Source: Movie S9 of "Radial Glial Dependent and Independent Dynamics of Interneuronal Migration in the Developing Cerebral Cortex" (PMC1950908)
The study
The authors film genetically labelled interneurons, which come from the ganglionic eminence, together with radial glia in embryonic mouse cortex, and ask what influence, if any, radial glia have on how interneurons move.

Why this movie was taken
It is one of several close-up views of the ventricular zone, where radial glial cell bodies lie. Embryonic day 16 Dlx5/6-cre-IRES-EGFP cortex was electroporated with BLBP promoter-DsRed2, cut into 200 µm coronal slices, kept in culture and imaged by confocal microscopy with a 20× objective. Green (EGFP): interneurons. Red (DsRed2): radial glia; only some are labelled, so individual cells can be followed. The yellow arrowhead marks the interneuron of interest. Single panel with black side borders; no drug or mutation is being tested. The movie covers 9.3 h in 35 frames (about 16 min apart on average; exact interval not stated). No clock or scale bar is visible in the frames supplied.

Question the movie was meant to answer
How does an interneuron in the ventricular zone move and behave in relation to a radial glial cell body?

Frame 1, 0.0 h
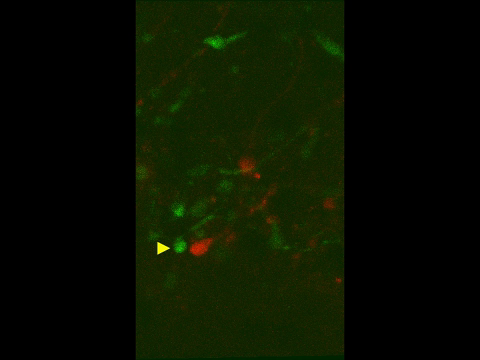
The germinal wall of the embryonic cortex brings together two cell lineages here. Radial glia, some reporting BLBP promoter activity with DsRed2, are the resident progenitors: their cell bodies sit in the ventricular zone, and each normally sends a long fibre to the pia and a short process to the ventricle. Interneurons, marked by Dlx5/6-driven EGFP, are born in the ganglionic eminence and enter the cortex tangentially. In other work they advance by extending a leading process and then pulling the nucleus forward in jumps, and some dive toward the ventricle before turning back to the cortical plate. Radial fibres are the classic scaffold for excitatory neurons; whether radial glia also influence interneurons is the open question, tested here at the soma.

At the start, the marked interneuron has a compact, rounded soma, so its nucleus is probably resting between steps. A thin EGFP segment lies in line with it, less than one soma length away, and runs past the glial flank on the pial side. It may be this cell's leading process with its base out of focus, in which case the cell is already polarized. The soma sits beside a labelled radial glial soma that tapers away from the presumed ventricular side, with only a narrow gap between them; unlabelled cells or fine processes could fill that gap. Farther from the ventricle, another interneuron is elongated with a clear process, the shape expected of a migrating cell.

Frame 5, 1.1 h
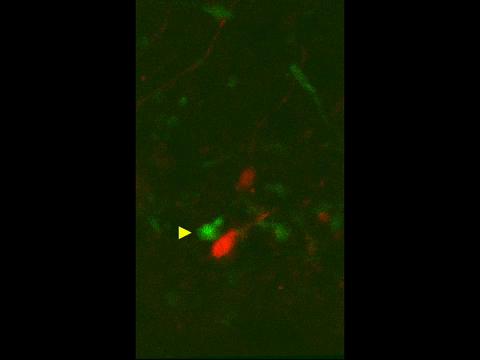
The marked interneuron has completed a migratory step that brings its soma up against the radial glial cell body. It first showed a long leading process reaching past the glial soma, away from the presumed ventricular side. A swelling then appeared in the proximal process while the soma stayed almost still, and the soma jumped forward only late in the interval, leaving a short, thick process in view. This fits nucleokinesis, in which the nucleus is probably pulled by microtubules and pushed by rear actomyosin contraction. The detached process segment seen at the start was probably this cell's, so it was already polarized.

The radial glial soma also shifted earlier along its own axis, briefly trailing a ventricular-side process, perhaps through interkinetic nuclear migration, though a focus change could contribute. Apposition does not yet prove adhesion: another interneuron passed a second labelled glial soma without stopping for long.

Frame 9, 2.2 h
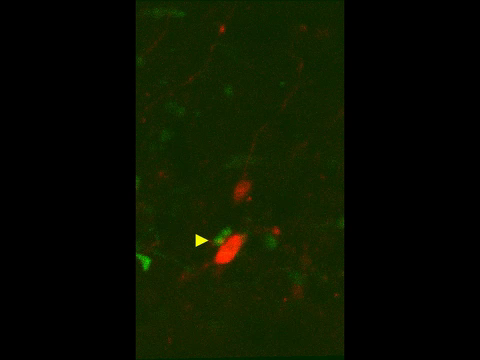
The interneuron stays against the radial glial cell body instead of passing it, and the contact becomes closer. After its jump, the short thick process is no longer seen and the soma rounds up, so forward translocation has largely paused. At 1.4 h a fine EGFP strand runs from it along the glial cell's pial process and on to another interneuron; it could be a probing process of either cell, and it is gone by the next image. The marked soma then presses into the glial flank, and by 2.2 h it lies narrow and elongated along the glial soma's long axis, having slid less than a soma length relative to it.

The glial cell also changes shape. Its soma developed a shoulder and then a concave face where the interneuron sat, with a tapered ventricular-side process, before becoming oval again. This could reflect passive indentation, active glial remodelling or interkinetic movement. The images at 1.6 and 1.9 h are nearly identical, so they cannot show how long that shape lasted.

Prolonged apposition makes adhesion more plausible, but crowding could also hold the cells together. Overlapping signals cannot establish membrane contact at this resolution, and the interneuron's dimming may partly reflect a move out of focus. Other interneurons keep changing position, so the pause is local.

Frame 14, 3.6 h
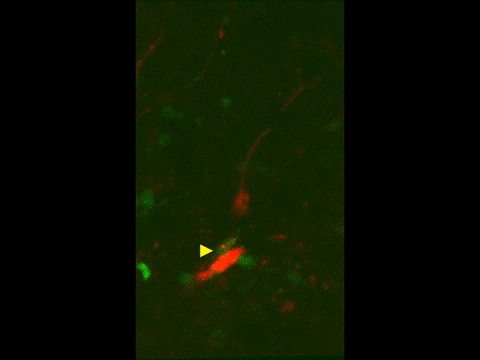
The interneuron stays with the radial glial cell body without migrating on, but it remains active there. It first rounds up at the glial soma's pial-side end, then elongates again along the flank, moving back and forth by less than a soma length, as if probing or shuffling rather than translocating. Both cells also shift ventricularly, but neighbouring cells do too, so this is probably slice drift.

The radial glial cell remodels: a thick ventricular-side process appears early and persists, and its soma becomes slender. Cytoplasm may be flowing into the process during interkinetic movement, though a change in focal plane could also reveal it.

A DsRed spot recurs over the interneuron. It could be a fine glial protrusion at the interface, glial material taken up, or simple optical overlap.

An elongated interneuron reaches the glial process and a rounded one then remains there; another EGFP cell appears on the soma's opposite flank. Several interneurons beside one glial cell fit local attraction or adhesion, but chance crowding remains possible.

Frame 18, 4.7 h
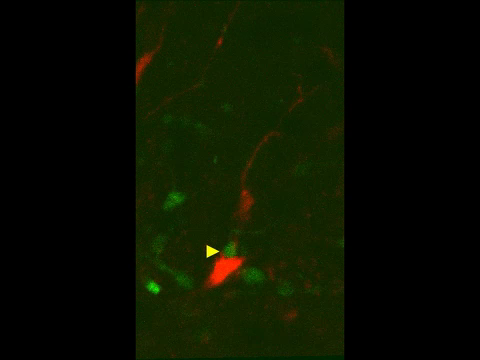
The radial glial cell now actively reshapes itself around the interneuron, so the contact looks less like one cell parked on a passive surface. Its thick ventricular-side process shortens as the soma broadens into a wedge by 4.1 h. Irregular DsRed protrusions grow from its pial-side shoulder beside the interneuron, are largest at about 4.1 to 4.4 h, and have mostly withdrawn by 4.7 h. Extension and retraction within an hour suggest actin-driven probing. This favours a glial protrusion as the source of the earlier DsRed spot, although overlap in depth remains possible.

A second glial cell also reaches this site. The next labelled soma on the pial side trails a thin DsRed process toward the ventricle, and by 4.4 to 4.7 h it comes down along the interneuron's other side. The marked cell therefore lies between the soma of one radial glial cell and the ventricular-side process of another, in projection at least.

The interneuron moves from the flank onto the first glial soma's pial end and rounds up there. A thin process pointing pially at 4.4 h brings no clear translocation, so it may be testing a new direction while still held.

Nearby, another interneuron advances behind a leading process, and one near the glial soma's ventricular end extends a process away from it, so the tissue still permits migration.

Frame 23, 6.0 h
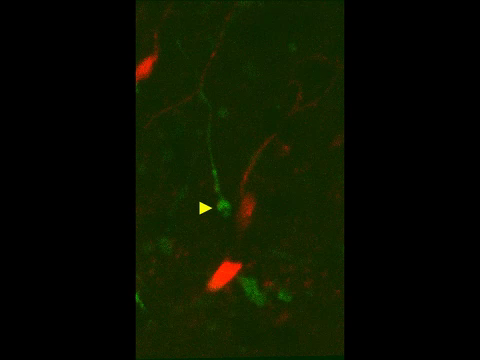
The interneuron ends roughly four and a half hours beside the radial glial cell body by repolarizing toward the pia and jumping away. A thin leading process is visible by 4.9 h and lengthens to more than ten soma lengths by 5.5 to 5.7 h, while the soma stays on the glial pial end. At 5.7 h the soma narrows into the process base, and by 6.0 h it lies about three soma lengths away, level with the neighbouring labelled glial soma and roughly one soma width from it. Slow exploration followed by rapid translocation fits nucleokinesis, with actomyosin contraction probably helping to break residual adhesion.

The process meets a bend in another labelled glial fibre and does not turn along it. A faint EGFP segment already continues past the bend at 5.5 h and is seen again at 6.0 h, so the process probably crosses the fibre; it may sample it in passing, though overlap in depth is possible.

The glial cell keeps a fine lateral protrusion and re-extends its ventricular-side process at 5.5 to 5.7 h; both are much reduced after separation. This timing fits contact-linked remodelling but cannot show which cell triggered release. Another interneuron stays beside the opposite flank and elongates, so departure is specific to the marked cell.

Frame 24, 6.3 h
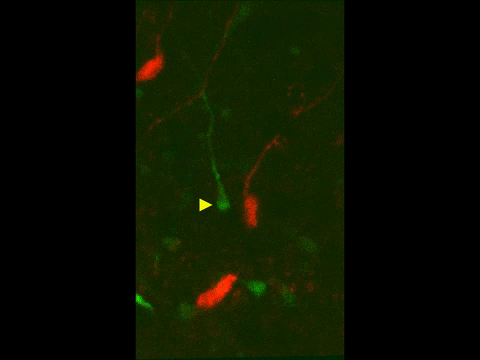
The interneuron pauses after its jump but stays polarized toward the pia, while the radial glial cell accounts for most of the further separation. The interneuron's soma barely advances beside the neighbouring labelled glial soma, about one soma width away, as the base of its leading process thickens into a cone. Cytoplasm may be moving into the process ahead of another nuclear step. The process still crosses the bend in the other glial fibre, and its thin distal part continues past it on the far side. The cell may touch that fibre in passing, but nothing here shows its tip anchored there.

The radial glial soma moves ventricularly by nearly half its length, while the neighbouring labelled glial soma hardly moves, so general drift is unlikely. This is consistent with interkinetic nuclear migration, in which the nucleus moves toward the ventricle in G2 (PMC4309187). The first glial cell also changes from a wedge to a slender rod, but the neighbouring glial soma brightens and becomes a rod at the same moment, losing its ventricular tail. A shift of focal plane therefore explains part of these shape changes, including perhaps the interneuron's cone, and relaxation after contact cannot be inferred.

The interneuron at the glial cell's opposite flank rounds up and does not follow, leaving a small gap, so any adhesion there was too weak to carry it along. It sends out fine processes instead, one across the glial pial end.

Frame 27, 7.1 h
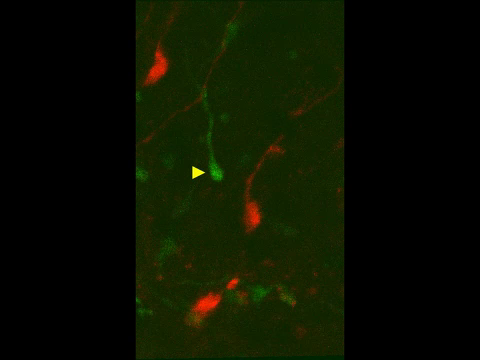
The interneuron takes another nuclear step toward the pia, as the thickened process base at 6.3 h had suggested. By 6.8 h its soma has jumped more than one soma length, compact and with a short trailing tail, and it advances only slightly more by 7.1 h as a tapered cone reforms ahead of it. The images at 6.3 and 6.6 h are nearly identical, so the pause before the jump cannot be timed. The distance from the soma to the bend in the other glial fibre shrinks by about a quarter, while the thin process still runs on past the bend. The soma is therefore moving along a process already laid across the fibre; a hold at the crossing point is possible but not shown.

The former glial partner moves further ventricularly. Its pial end narrows to a neck by 6.8 h, leaving a small DsRed-filled piece apparently separate at 7.1 h. This is probably a swelling in its pial process, left behind as the nucleus descends; the link may be too thin or out of focus. Faint EGFP lies over the neck, so another cell there could be squeezing or hiding the link. A division is less likely, given the unequal sizes.

The interneuron left at the glial flank keeps its soma in place and holds a long thin process across the glial cell's pial side, so it is exploring tangentially.

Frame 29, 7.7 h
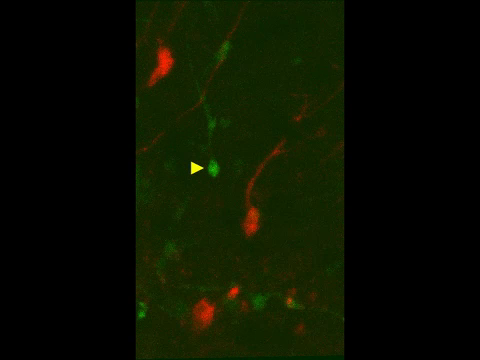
The interneuron is between steps, with its leading process apparently preparing the next one. The soma edges only slightly pially, loses its tapered cone and becomes compact by 7.7 h, while EGFP in the process concentrates into a swelling about two soma lengths ahead, joined by a faint thread. In other migrating interneurons, such swellings hold the centrosome and Golgi before the nucleus follows (PMC4522564); here that content is a guess, and defocus or overlap with a faint neighbour could contribute. Beyond the swelling the process still crosses the bend in the glial fibre and continues past it.

Another interneuron moves ventricularly along that fibre, faster early in the interval, consistent with the fibre serving as a substrate.

The former glial partner descends slightly and rounds up by 7.4 h. This could be premitotic rounding after interkinetic descent, but no division is visible. The small DsRed piece remains apparently separate and follows little.

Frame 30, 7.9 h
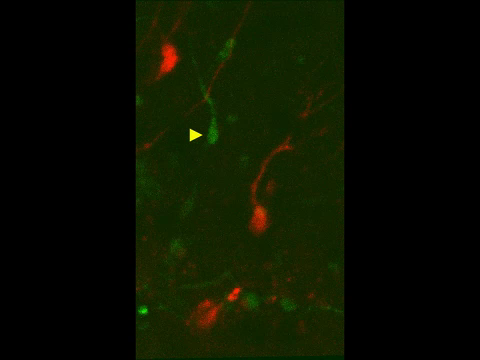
The interneuron makes the nuclear step that its process swelling foreshadowed. Within this one interval its soma jumps nearly two soma lengths toward the pia, against only a slight tissue shift, and ends just behind the swelling's former position. Soma and swelling now form one teardrop tapering into a thick leading process. This makes it likely that the swelling belonged to this cell, and it fits the known two-stroke cycle in which the organelle-rich dilation advances first and the nucleus catches up (PMC4522564). The process beyond the bend in the glial fibre is now plain, so the cell is crossing that fibre rather than pulling toward an attachment at its tip; adhesion along the crossing remains possible.

The former glial partner stays near the ventricle but its rounded soma becomes two-lobed, with a notch on the pial side. The brighter lobe tapers toward the small DsRed piece and nearly reaches it, which supports the piece being a swelling in its pial process. The lobes could be an early stage of division after the rounding at 7.4 h, or an indentation by a neighbouring cell; they are not separate here, so the image cannot decide. The interneuron on the other glial fibre barely moves along it.

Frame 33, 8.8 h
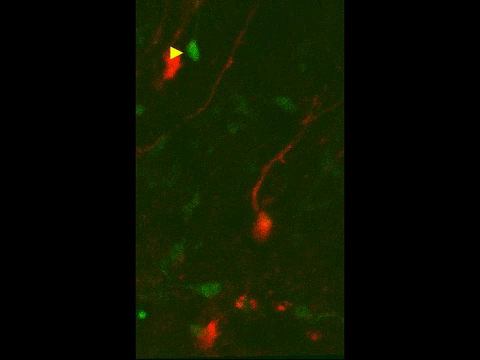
The interneuron now migrates more continuously, and it crosses the glial fibre rather than turning along it. By 8.2 h its soma has advanced about two soma lengths and lies elongated over the bend. It then covers just over one soma length in each later interval, clearing the fibre without a visible stop. The tissue drifts slightly the opposite way, so this is active movement; shorter nuclear jumps could be missed between images. By 8.8 h the soma is compact beside another labelled glial soma, with only a faint pial process in view. A gap remains, so a second pause is not established.

Near the ventricle, the interneuron that had stayed at the former glial partner's opposite flank leaves at last. Its soma follows the long tangential process across the pial side of that glial cell, over the small DsRed piece at 8.5 h and beyond it by 8.8 h. A long stay beside a glial cell can therefore end in tangential as well as pial migration.

The glial cell descends further. Its two lobes deepen into a V at 8.2 to 8.5 h, then one narrow soma remains by 8.8 h with an EGFP cell beside it. No second DsRed soma appears, so division is not shown; indentation by that neighbour or withdrawal of a lobe would look the same. The DsRed piece persists but shrinks, and the small spots near it were already present. The interneuron on the fibre vanishes after 8.2 h, probably by leaving focus.

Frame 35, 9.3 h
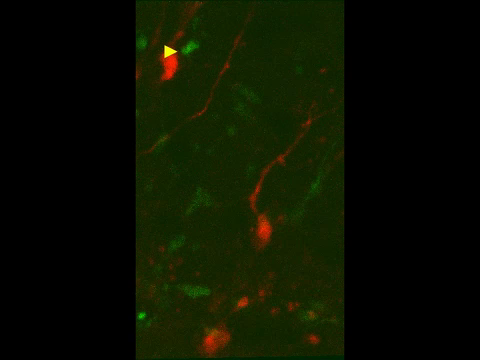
The interneuron slows sharply beside another labelled radial glial soma, after crossing the glial fibre without stopping. Its soma moves less than one length in half an hour, turning from upright to oblique by 9.0 h, with one end directed toward the glial soma's pial end. A narrow gap remains and its leading process is no longer clear. This resembles its first contact, so the glial soma may again be a local stopping point, but an ordinary rest between nuclear steps looks the same, and the movie ends too soon to tell.

The former glial partner broadens near the ventricle by 9.3 h without visible division. A faint DsRed thread now links it toward the persistent small piece, which strengthens the reading of that piece as a swelling in its pial process; the other spots remain unexplained. The EGFP cell at its flank now overlaps its pial face.

The tangential interneuron elongates and advances about half a soma length, so migration continues nearby. EGFP signal is again clear on the crossed fibre, now on the ventricular side of the bend, perhaps the interneuron that left focus.

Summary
Radial glia, the resident progenitors of the ventricular zone, share this tissue with interneurons that migrate in from the ganglionic eminence. An interneuron explores with a leading process, then its nucleus follows in jumps. The marked cell reached a labelled radial glial soma by 1.1 h, pressed against its flank by 2.2 h, and stayed until about 5.7 h, shuffling by less than a soma length and moving onto the glial pial end by 4.7 h. Meanwhile the glial cell changed shape and extended and withdrew small protrusions, most clearly at 4.1 to 4.4 h, and a neighbouring glial cell's ventricular-side process came down beside the interneuron. From 4.9 h the interneuron grew a long pial process, which probably crossed another glial fibre as early as 5.5 h. By 6.0 h its soma had jumped away, pausing level with the neighbouring glial soma. Further jumps came by 6.8 and 7.9 h, the second preceded by a swelling in the process at 7.7 h. The soma then crossed the fibre and slowed beside another glial soma by 9.3 h. The first glial cell's soma moved ventricularly after separation, probably by interkinetic nuclear migration, and rounded up at 7.4 h. A second interneuron at its opposite flank left tangentially after 8.2 h.

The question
The movie answers this partly. It shows clearly that an interneuron can stop beside a radial glial soma, stay close for roughly four and a half hours while remaining motile, then repolarize and migrate toward the pia. The images from 1.1 to 5.7 h show the association, and 6.0 to 7.9 h the departure. Other interneurons kept moving during the pause, so the tissue permitted migration. Adhesion or signalling is plausible, but overlap at this resolution cannot prove membrane contact, and unlabelled neighbours could have held the cell. One marked cell without perturbation cannot show that the glial soma caused the pause or the new direction; the interneuron at the opposite flank stayed for hours too, but left tangentially. The slowing at 8.8 to 9.3 h is too brief to count as a repeat.

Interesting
The glial cell remodelled while the interneuron was beside it, with protrusions at 4.1 to 4.4 h that had mostly withdrawn by 4.7 h. The neighbouring labelled glial soma showed no comparable protrusions then. This could mean two-way signalling, but the first glial cell also changed shape strongly after the interneuron left. I am fairly sure of the shape change but unsure of its cause; membrane-targeted reporters, faster volumetric imaging and comparison with uncontacted glia would test it.

The glial soma descended after the interneuron left, by over half its length relative to the neighbouring glial soma between 6.0 and 7.1 h, leaving one small DsRed piece on its pial side. It later rounded and became two-lobed (7.4 to 8.5 h), which could be a division, but two daughters are never seen. Contact may have delayed nuclear movement, or the timing may be chance. Descent is likely real, the link with contact weak. A nuclear and cell-cycle reporter, compared between contacted and free glia, would separate these and show whether the piece is a process swelling.

The interneuron crossed a glial fibre without a visible stop of its soma there (7.9 to 8.8 h), although it had paused at a soma. Soma and fibre may differ in adhesion; confidence is low, because depth is unresolved. Dwell times across many encounters, then blocking candidate adhesion molecules, would test this.

